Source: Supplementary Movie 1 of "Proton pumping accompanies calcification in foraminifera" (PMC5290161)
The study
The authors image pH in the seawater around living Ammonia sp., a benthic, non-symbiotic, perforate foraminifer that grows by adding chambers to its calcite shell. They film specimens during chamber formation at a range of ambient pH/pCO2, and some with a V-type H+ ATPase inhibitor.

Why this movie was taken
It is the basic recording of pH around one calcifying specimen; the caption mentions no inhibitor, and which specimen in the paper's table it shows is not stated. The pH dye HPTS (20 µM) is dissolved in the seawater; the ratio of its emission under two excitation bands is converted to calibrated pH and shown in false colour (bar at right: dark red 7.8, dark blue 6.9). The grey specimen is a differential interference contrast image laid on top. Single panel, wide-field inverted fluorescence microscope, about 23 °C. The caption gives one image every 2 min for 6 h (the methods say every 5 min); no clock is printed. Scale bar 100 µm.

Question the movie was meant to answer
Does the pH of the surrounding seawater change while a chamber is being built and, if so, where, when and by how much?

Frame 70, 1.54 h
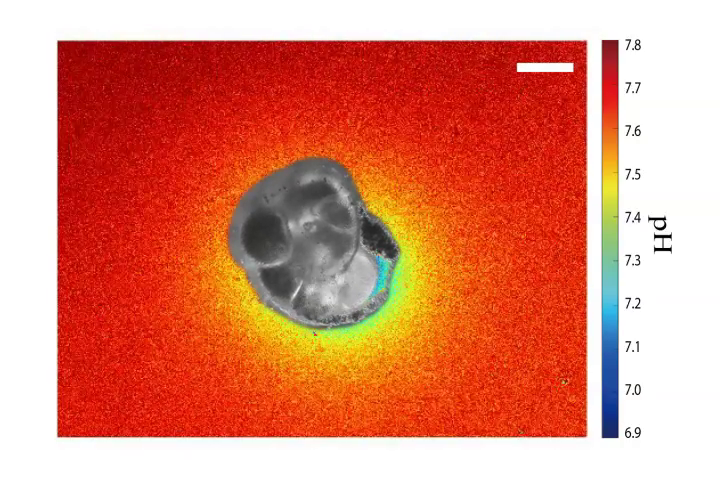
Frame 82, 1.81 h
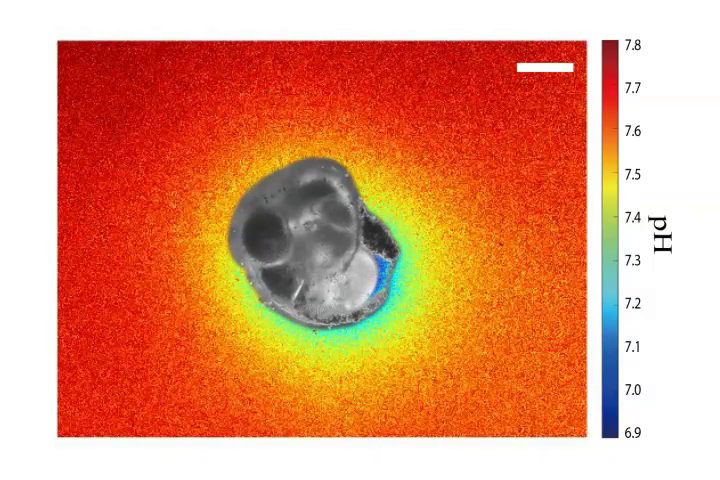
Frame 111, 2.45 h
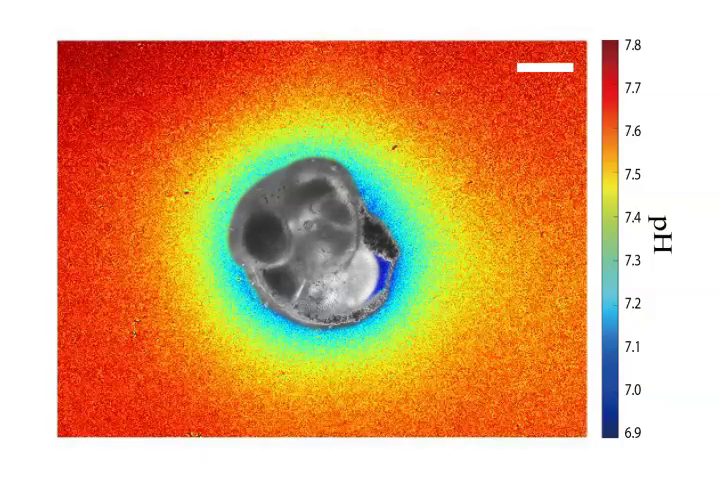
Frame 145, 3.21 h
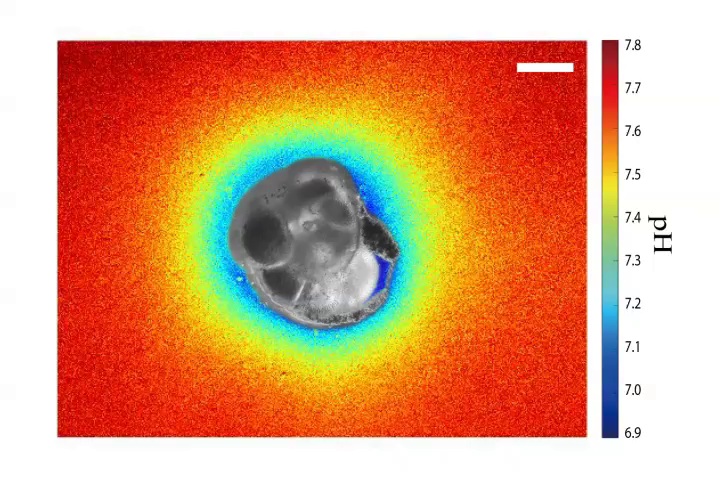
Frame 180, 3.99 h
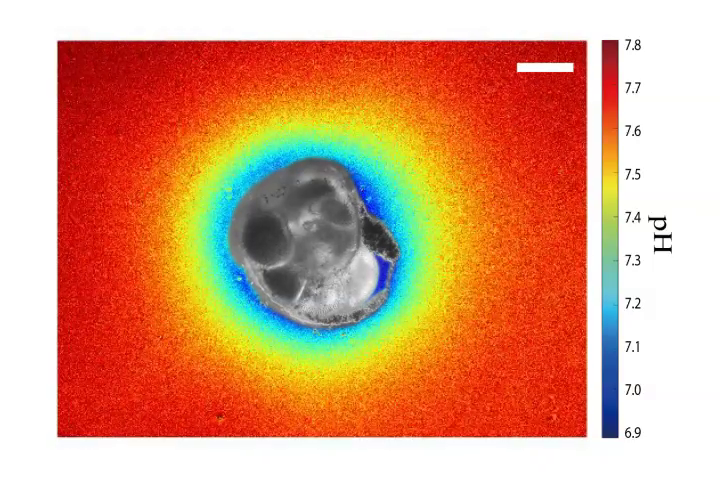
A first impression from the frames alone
Acid release from the older shell is delayed and catches up after the new chamber has nearly levelled off. Seen: at 1.41-1.81 h the halo is skewed to the new chamber. From about 1.8 to 3.2 h, water at the older shell falls from about 7.4-7.55 to near 7.2, while the gap changes little after about 2.4 h, and the halo ends nearly concentric. Established: diffusion across this specimen takes at most minutes, and Ammonia adds calcite over earlier whorls with each chamber. Inference: spreading from one fixed source should not take over an hour to become concentric, so a second source switches on or recruits progressively around the old wall. This may be lamellar calcite laid on its own schedule, pump recruitment spreading from the new chamber, or CO2 leaving through the old pores.

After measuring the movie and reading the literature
Acid release reaches the old shell late
In the one filmed single-celled shell-builder, the water turned acid first beside the new chamber and about 40 minutes later around the far side of the old shell; one unchanging source plus spreading does not fit this, so the old shell surface probably began releasing more acid in its own right.

Two tests that the biology needs could not be run: a second specimen, and a label showing when calcite reaches the old whorls. What follows is one specimen in one movie.

Ammonia builds a chamber while acid leaves the cell and lowers the pH of the water around it. The first reader noticed that the halo begins lopsided, at the new chamber, and becomes even later. Measured against angle, that is correct. Beside the new chamber pH falls fastest at 1.3 h; on the far side at 2.1 h. Half-rise times lengthen along both flanks, from 1.38 h to about 2.0 h. The difference between the sides is 0.24 pH at 1.8 h and almost nothing at 3.0 h.

Could one unchanging source do this? I converted pH to acid load and froze the early pattern, allowing any strength, any uniform background and any tilt. It fails: the residual reaches about half the spatial variation, with too little acid at the far side. Diffusion at ordinary speed settles within minutes. Solving for surface flux with a free background gives far/near 0.2 at onset, 0.38 at 1.8 h and about 1 at 3.0 h; the near flux is almost flat from 1.8 h while the far flux more than triples. So the source itself probably spreads.

Some measurements pull the other way. The plain radial slope shows a smaller and slower shift, to about 0.7, and far slope relative to load falls during the catch-up, as acid arriving from elsewhere would do. Simulated ratios without background subtraction also creep upward in a flat geometry. Background tilt shares the axis and may explain the final 0.05 pH step. Early flow is opposed by equal halo widths on both sides, but was not modelled. The far side was never silent.

The cause is untested. Rotaliids lay calcite over earlier whorls with each chamber, so later lamellar deposition is the natural candidate; DIC brightness did not support it where the delay is longest. pH cannot separate pumped protons from CO2.

The source paper reports the whole-shell halo and the stronger fall at the new chamber. Its Fig. 1a shows the change in shape without comment, Fig. 1b follows one line, and the flux model assumes a uniform surface. Neither the remaining figures nor the supplements and reviews mention the delay. Searches found no such report, though older microsensor work was not accessible. Timed calcein pulses with angle-resolved pH in several specimens would decide it.

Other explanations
1. One fixed source plus diffusion and buffering (about 5%). For: slow creep of unsubtracted ratios in the cylinder simulation (0.15 to 0.49) and falling far slope/load. Against: frozen pattern plus free offset and plane fails by 47-53% of SD at 2.6-3.6 h; measured subtracted ratio reaches about 1. Simulations are linear and idealised.

2. Dish-wide build-up or background tilt (about 5%). For: far field fell 7.76 to 7.66; tilt grew from 0.03 to 0.105 pH along the same axis, and the step from 2.6 to 3.0 h coincides with a tilt drop of 0.05. Against: the tilt was steady (0.105 to 0.090) while the ring difference fell 0.242 to 0.089 between 1.8 and 2.6 h; result survives a free offset and plane.

3. Early water flow over an evenly releasing shell, then still water (about 10%). For: the far-field tilt. Against: halo half-distances alike on both sides at onset, 58/57, 68/69, 75/70 um. Not modelled, no tracer; against it, but not excluded.

4. Roll, drift or focus (about 3%). For: inner DIC features shift about 2-4 px (4-8 um) over about 1-2.5 h, the same period. Against: a few degrees at most on a 144 um radius.

5. Display clipping. Affects the gap after 2.5 h, not the ring outside the envelope, which levels near 7.2.

6. Respired or calcification CO2 leaving by the old pores (about 10%). Not separable by pH: acid and CO2 loads agree within a few per cent. Against bulk respiration: no gradient under bafilomycin; this does not exclude CO2 set free by pump-driven calcification.

7. Wide-field projection: blunts contrast and hides top and bottom surfaces, so absolute flux ratios are uncertain; static, so it should not create a lag.

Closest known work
Nearest: PMC5290161 (opened), the source paper. Same movie; reports the whole-shell halo, strongest at the new chamber. Left as new: in this specimen the old-shell part comes later, graded along both flanks, and the inferred flux pattern goes from one-sided to nearly even.

PMC12047421 (opened, text; figures not viewable): HPTS maps of calcifying Ammonia tepida with mitochondria; strongest fall about 80 min after start; flux along one line. No angular timing in the passages read; its map series could show the same thing.

PMC10284544 (opened in part): A. beccarii, acidic vesicles in the three youngest chambers and high pH round the new chamber. A possible staged route; no external angular map in the parts read.

PMC6400897 (opened, passages): states that lamellae are added over previous whorls with every new chamber. Makes a late old-shell source plausible; no minute-scale timing.

Not opened: Glas et al. 2012 (microsensors, Ammonia), seen only as a reference; not found in the open set. Eight searches found no report of delayed old-shell acid release.

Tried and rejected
Phase correlation for drift gave spurious jumps of about 40 px; a rerun failed on a library argument; direct gradient matching gave at most about 4 px change. DIC rim brightness as a calcite marker was rejected: brightening only at 180-270 deg, with feature shift. Late far-side overshoot (ratio 1.1-1.2) was not claimed: raw pH is only equal. 'Old shell silent at first' was not upheld: far flux is 0.13-0.3 of near at onset. My earlier statement that catch-up mostly overlaps the near-side fall was revised after a check: true for pH, not for inferred flux. The unscreened multipole fit needs negative offsets down to -143 umol/kg, so its absolute values are not used; the screened fit has offsets of -10 to 35 and gives the same time course.

